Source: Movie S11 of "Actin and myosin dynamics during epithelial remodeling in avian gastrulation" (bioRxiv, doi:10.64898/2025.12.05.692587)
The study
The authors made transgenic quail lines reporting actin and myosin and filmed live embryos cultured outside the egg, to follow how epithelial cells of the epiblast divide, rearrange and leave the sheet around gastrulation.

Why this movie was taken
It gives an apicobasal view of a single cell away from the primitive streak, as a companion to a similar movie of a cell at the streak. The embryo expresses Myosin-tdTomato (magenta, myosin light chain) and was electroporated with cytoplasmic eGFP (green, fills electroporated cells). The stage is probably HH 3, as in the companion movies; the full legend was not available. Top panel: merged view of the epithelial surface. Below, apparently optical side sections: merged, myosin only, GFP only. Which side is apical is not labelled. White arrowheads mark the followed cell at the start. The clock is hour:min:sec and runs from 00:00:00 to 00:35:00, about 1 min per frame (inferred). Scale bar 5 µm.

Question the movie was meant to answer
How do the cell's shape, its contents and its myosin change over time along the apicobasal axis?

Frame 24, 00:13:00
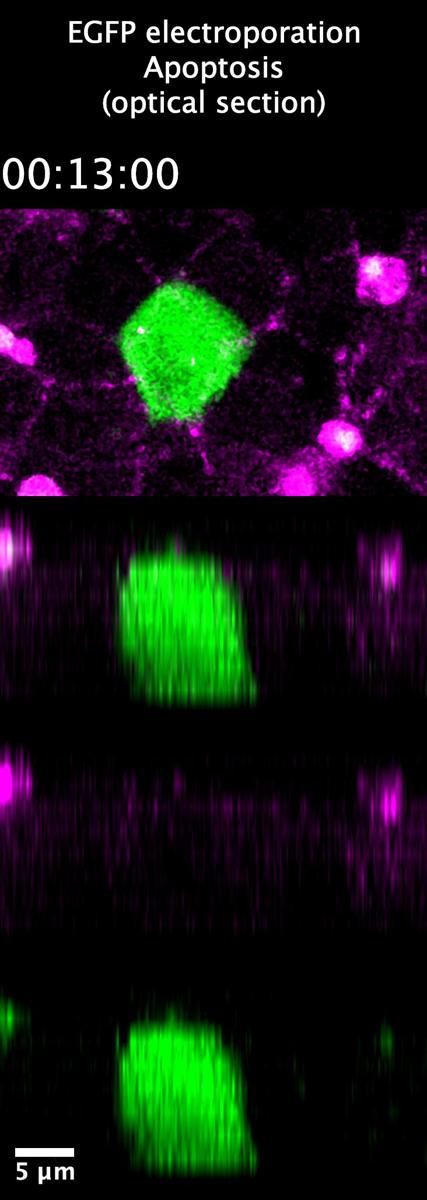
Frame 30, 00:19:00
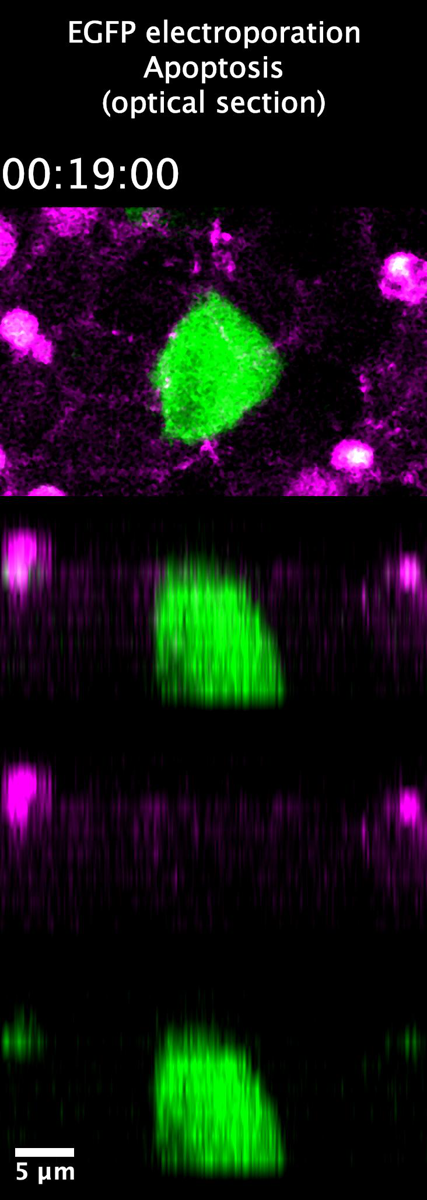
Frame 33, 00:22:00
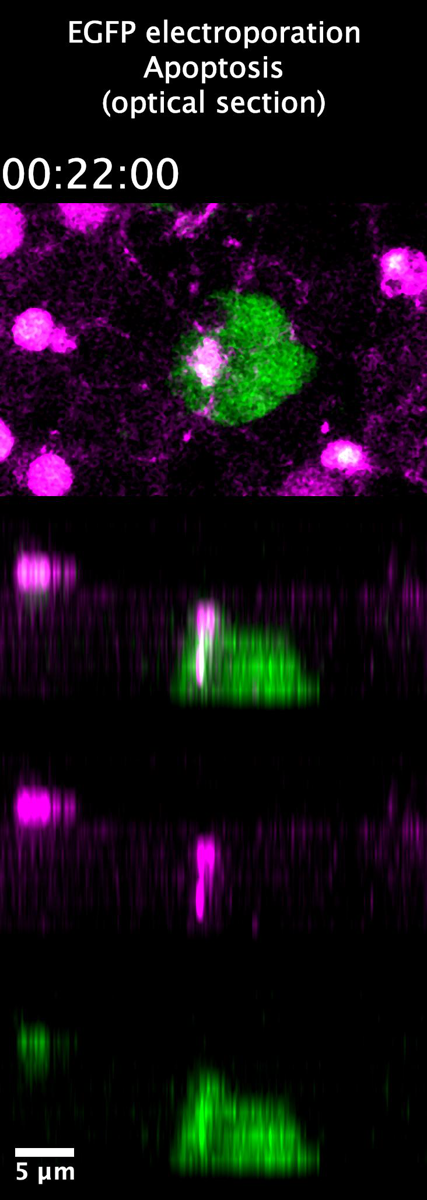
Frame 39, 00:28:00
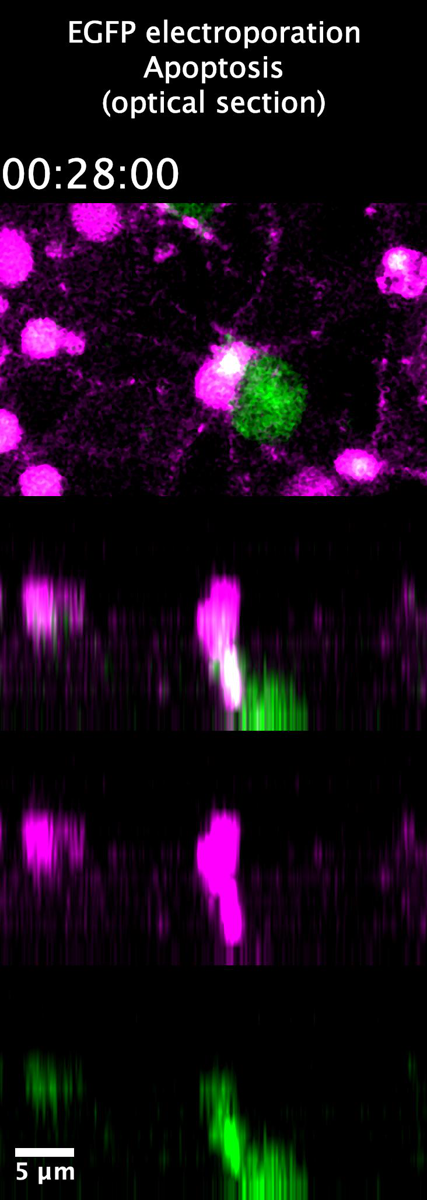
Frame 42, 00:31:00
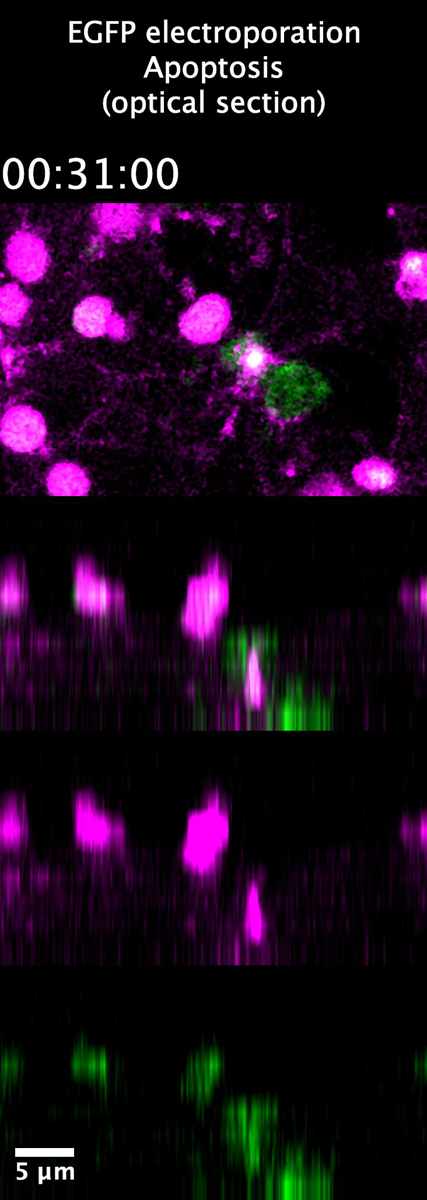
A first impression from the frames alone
Switch-like collapse of the apical face, with myosin spread across the face before it condenses. Frames and notes: the apical outline held near 60 µm² until 20:00, became a patchy myosin mesh of about 3 by 9 µm at 21:00, and was a focus about 3 µm across at 22:00. No closed ring was seen beforehand. Established: apoptotic ROCK activation can contract a cell's own cortex, while extrusion is often described as led by a ring in neighbours. Inference: medial myosin before any ring favours an abrupt, cell-autonomous contraction, unlike the gradual, pulsed constriction expected of ingression. The unusual points are the lack of a graded build-up and the order of mesh first, then focus.

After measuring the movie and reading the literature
Dying cell's surface fills with myosin and collapses
In three of three dying quail embryo cells followed here, the outer face filled with the motor protein myosin and shrank to a dot within minutes; the authors already report this as caspase-dependent death, and the one cell filmed fast enough shows a rapid but graded shrinkage rather than an instant switch.

Untested first: whether the contraction is the dying cell's own, and what triggers it in this cell. That needs mosaic myosin, a live caspase sensor and ROCK inhibition; none can be run on these files.

A quail epiblast cell away from the streak dies. The first reader saw its apical face stay open until 20:00, fill with myosin at 21:00 and shrink to a dot at 22:00, and inferred an abrupt, cell-autonomous contraction with medial myosin before any ring.

The pixels largely agree. The cell has no bright myosin object at frames 30-31; a patch of 3.9 x 9.2 µm appears at frame 32 and condenses to 4.1 x 4.6 and 3.5 x 3.5 µm. Medial myosin before is low and flat, and no closed ring is seen. Repeats and focus loss do not explain it. Against the reader, the 60 µm² plateau is too neat: the outline scatters from 35 to 64 µm², reads 54 to 40 µm² in frames 27-30, and is poorly resolved in frame 31. The patch first appears on a face already shrunk, so this film cannot order spreading and shrinking.

The plaque-then-focus sequence occurs in 3 of 3 extruding cells followed (this one, S5 right, S9 right) and in 0 of 3 ingressing cells, by eye. Only one of these cells was filmed fast enough to test for a switch. In it (S5) area falls from 93 to 31 µm² in about 2 min while medial myosin rises from 23 to 104. So that collapse is rapid but graded, and the missing build-up here is probably slow sampling. The rim brightens with the medial signal, not before. Against a simple accumulation story, medial mean times area stays constant for the first 40% of shrinkage, rises briefly, then falls; a neighbour's noise is large enough to make this only a hint.

The paper states the finding: sudden accumulation across the apical surface as a plaque which abruptly contracts, then a rise in neighbours, unlike the belt of ingression. It plots the collapse for 24 cells in 4 embryos (Fig 3I-J), links plaques to cleaved caspase-3 and extrusion to caspases (Fig 4), and draws the medioapical model (Fig 5C). Supplementary Fig 3D shows it in xz. Supplementary Fig 4 was read only as a legend. In flies, dying cells can constrict before myosin rises.

Verdict: real, a known apoptotic extrusion and a central reported result of the source; 'switch-like' is overstated and autonomy remains inferred.

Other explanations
1. Neighbour-owned ring leads (about 10%). Against: no closed ring seen before the patch; in S5 (1 cell) rim signal is flat (110-112) through frame 61 while area has fallen from 93 to 75 µm²; the paper places the neighbours' rise after plaque contraction. For: rim and medial signals climb together from frame 62, the upper neighbour's rim rises from 95 to 126 over frames 60-70, and the owner of a shared junction cannot be resolved.
2. Ingression, not death (under 2%). Against: the cell fragments; streak ingression takes about 20 min with a junctional belt.
3. Floating debris gives the patch (under 3% for frames 32-33). Against: the patch is elongated along the face, joins the neighbours' junctions and coincides with the fall in column height. For: bright debris is common in this film and overlies the cell from about frame 37 (supplied frames).
4. Shrinkage first, with myosin concentrated by it (open, about 35% as the order of events in S5). For: medial mean x area stays 287k-309k in frames 59-63 while area falls 43%, rising only at frames 64-65 (369k, 479k). Against: one cell, compressed 8-bit projection, background not removed; medial mean is already up from frame 61; the paper's Fig 3G time series shows faint face-wide signal early.

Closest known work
Nearest: the source preprint 10.64898/2025.12.05.692587 (opened): same observation, same contrast with ingression, same caspase reading, in many cells. Nothing in the first reader's finding is left as new; only the fine order of shrinkage and medial myosin is unplotted there.
PMC9233712 (opened, passages), fly notum: caspase-dependent extrusion whose apical constriction starts without a junctional or medio-apical myosin rise; later, the dying cell's myosin slightly precedes that of neighbours. Differs: about 30 min, late supracellular ring, no plaque. It is also the precedent for shrinkage before myosin.
PMC6658619 (opened, passages), fly leg: dying cells constrict first, myosin is recruited at the end of constriction, then an apicobasal cable forms. Differs: no face-wide plaque in the passages read.
PMC8860846 and PMC5665469 (abstracts only): extrusion review, and extrusion treated as contraction of an actomyosin ring.

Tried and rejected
Green outline as apical area: rejected, because the top panel is a maximum projection. Automatic apical contour: usable as a range only; visibly poor in frames 25-26 and 31. Repeated-frame and focus artefacts: excluded for frames 31-34. Patch measures from frame 36: rejected. Neighbour controls in S5: the upper one is usable; the lower one is not a clean control, since its area jumps, its medial signal wanders from 22 to 32 in frames 55-59 with no plaque, and from frame 65 it drops. It shows the size of segmentation noise (medial x area varying 166k-282k), which weakens the constant-total reading of the target. One script failed and was rerun. Searches for the avian neural-tube apoptosis work cited as reference 50 did not find it.

